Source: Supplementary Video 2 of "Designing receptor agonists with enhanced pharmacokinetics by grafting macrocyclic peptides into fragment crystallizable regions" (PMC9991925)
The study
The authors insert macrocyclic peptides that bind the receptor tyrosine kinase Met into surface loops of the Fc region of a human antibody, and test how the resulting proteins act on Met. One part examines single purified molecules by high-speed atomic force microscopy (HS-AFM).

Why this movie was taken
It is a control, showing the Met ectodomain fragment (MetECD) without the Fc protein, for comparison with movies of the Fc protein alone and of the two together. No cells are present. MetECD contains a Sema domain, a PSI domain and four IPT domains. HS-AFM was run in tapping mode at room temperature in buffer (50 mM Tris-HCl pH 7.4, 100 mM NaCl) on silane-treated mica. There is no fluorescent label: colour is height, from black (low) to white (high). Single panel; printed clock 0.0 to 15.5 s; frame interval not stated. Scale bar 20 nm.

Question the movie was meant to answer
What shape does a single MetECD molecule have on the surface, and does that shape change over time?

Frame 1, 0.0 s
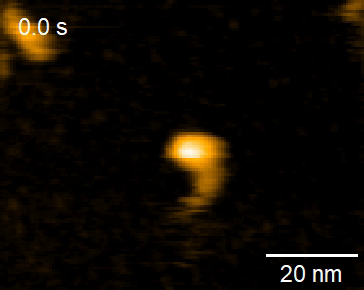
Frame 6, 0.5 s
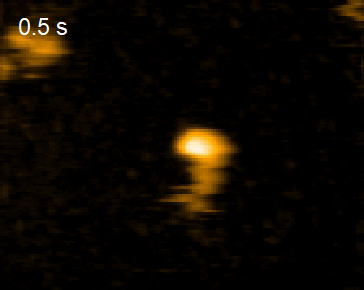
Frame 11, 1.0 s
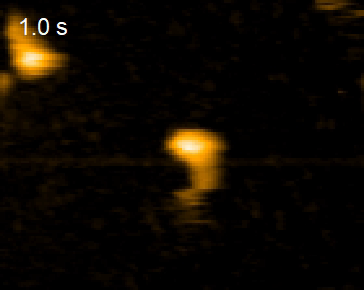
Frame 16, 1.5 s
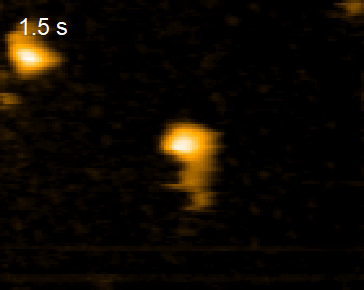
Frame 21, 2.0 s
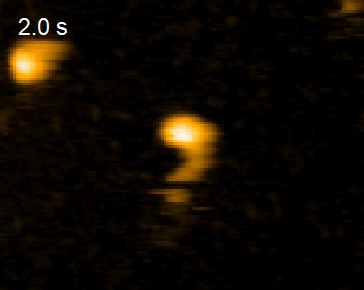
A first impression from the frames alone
The stalk always curls in one rotational sense, including after the molecule turns. Seen: traced from head to tip, the stalk bends clockwise wherever a clear curve can be followed (for example 0.0, 2.5, 3.5, 5.5, 9.5, 11.0, 13.5 and 15.5 s). This holds with the stalk on either side of the head. Inference: a freely jointed chain should sometimes bend the other way. The molecule therefore either keeps one face on the mica, with an intrinsically curved IPT chain, or has a hinge that opens to one side only. A purely in-plane turn preserves handedness; flipping over would reverse it. Scan-direction bias is less likely because the curl points to opposite sides of the field before and after the turn. One molecule cannot separate intrinsic curvature from a preferred adsorption face.

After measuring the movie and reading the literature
One Met receptor tail mostly curls clockwise
In a 15-second atomic-force movie of one Met receptor fragment, the tail bends clockwise in 23 of 32 scans, is nearly straight in 7 and bends the other way in 2, before and after it swings round; why it does so is untested, but related plexin receptors have tails curved like this.

What could not be tested comes first. One Met molecule is fully visible, so curl sense cannot be compared across molecules, adsorbed faces or scan directions. The cause of the curl is therefore open.

Met and plexins share a layout: a bulky Sema head followed by a tail of small PSI and IPT domains. This control movie follows one Met ectodomain on silanised mica in 32 distinct scans. Outside the head, the tail turns clockwise by more than 10 degrees in 23 of 32 scans, is straight within 10 degrees in 7 and turns the other way in 2. Other thresholds give 20 or 28 clockwise and 3 or 1 opposite. Relative to where it leaves the head, the tail leans clockwise in 30 of 32 scans and anticlockwise in none. Mirrored images reverse the looser whole-path measure. 'Always' becomes 'predominantly'.

The sense holds on both sides of a swing at 5.0-6.5 s: 7 of 11 scans before, 16 of 21 after. Rotation explains later scans better than a mirror image in 19 of 25, but mirror wins in 6, and the comparison is not independent of the curl. An in-plane turn is favoured, not shown.

Scanning may supply part of the late curl. Simulated straight, strongly jittering, dragged tails pointing up and right read as clockwise in 10 of 19 cases; those pointing down did so in 2 of 18. Under those conditions the tracer also failed to recover a real curl in down-pointing tails. Clean hooks at 11.0 and 15.5 s and the early scans argue against a pure artefact.

The other movies conflict. Video 4 shows a clockwise C, Video 3 an apparently anticlockwise tail. Both are crosslinked complexes in which tail ownership is unclear, so neither counts as a repeat or a refutation.

The source paper calls the IPT domains flexible and prints three early scans, all clockwise, without comment on sense. The idea is in print for the sister family: plexin A1 particles by negative-stain EM were 70% clockwise and 30% anticlockwise, ascribed to the adsorbed face, and whole ectodomains flexed in one direction only. By analogy, a built-in curve with one face kept on the mica is the best guess here, about 50%. A one-way hinge is not established, and cryo-EM leaves Met IPT3-4 unresolved.

What is left as new is small: one Met molecule in liquid, mostly keeping one sense. Many molecules and a rotated scan axis would decide it.

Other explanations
1. Surface pinning, about 25%: a flexible stalk held in one curl by attachment geometry and contact of base or tip with amino-silane mica. For: a single molecule, with straight and reversed scans. Against: the sense survives the swing of the stalk.
2. Scan and tracing bias as main cause, about 15%; as a contributor to the later scans, likely. For: false clockwise turn in 10 of 19 simulated straight up-right stalks against 16 of 21 observed; most detected streaks after the turn lie on the stalk side, to the right. Against: wrong or neutral sign for down-pointing stalks, where 7 of 11 are clockwise; clean hooks at 11.0 and 15.5 s.
3. Chance, about 10%: with one adsorbed molecule, the sign is one draw however many scans agree. The low autocorrelation of the turn (0.16 at 0.5 s) may be measurement noise as much as motion.

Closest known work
Nearest: PMC4892512 (opened), plexin A1 negative-stain EM. Domains 1-6 are comma-shaped, 70% clockwise and 30% anticlockwise, explained by adsorption on either side; full ectodomains are C-shaped, clockwise, with no straight or S-shaped particles, and 'the interdomain mobility of the stalk seems to be limited to one direction'. Same: Sema head, curved PSI/IPT tail, 2D handedness, one-way flexibility. Differs: plexin not Met; fixed particles on carbon; no time series; and here straight and reversed scans do occur. Left as new: one Met molecule followed in liquid, keeping mostly one sense.
PMC4980550 (opened): ring-like plexin A ectodomains, with a minority form whose outer half twists away.
PMC8249616 (opened): c-MET/HGF cryo-EM; IPT3-4 unresolved, about 20 deg stalk pivot at PSI-IPT1.
PMC7662982 (opened): HS-AFM of HGF.
PMC8325961 (opened): HS-AFM of cadherins, globule plus strand; passages found give no handedness.
PMC11300919 (opened): no match for AFM or stalk.

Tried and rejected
Angle-versus-radius slope: confounded by the off-centre bright peak; it was negative in 6 of 32 scans (5.0, 6.0, 8.0, 8.5, 13.0, and near zero or mixed in others), counted here as 5 negative. Full-path curvature from that peak overstates the count and was replaced by outside-head measures. Rotation-versus-mirror matching cannot exclude a flip (6 of 25 favour mirror). Head edge widths (1.74 left, 2.83 right) are confounded by the stalk lying on the right; Video 1 is symmetric. Edge molecules are cut off. First simulation crashed, redone; at strong jitter plus drag it shows the tracer can fail. Five searches for Met structure, AFM and surface handedness and two on directional bending returned no report of Met curl sense; a check found the plexin papers.

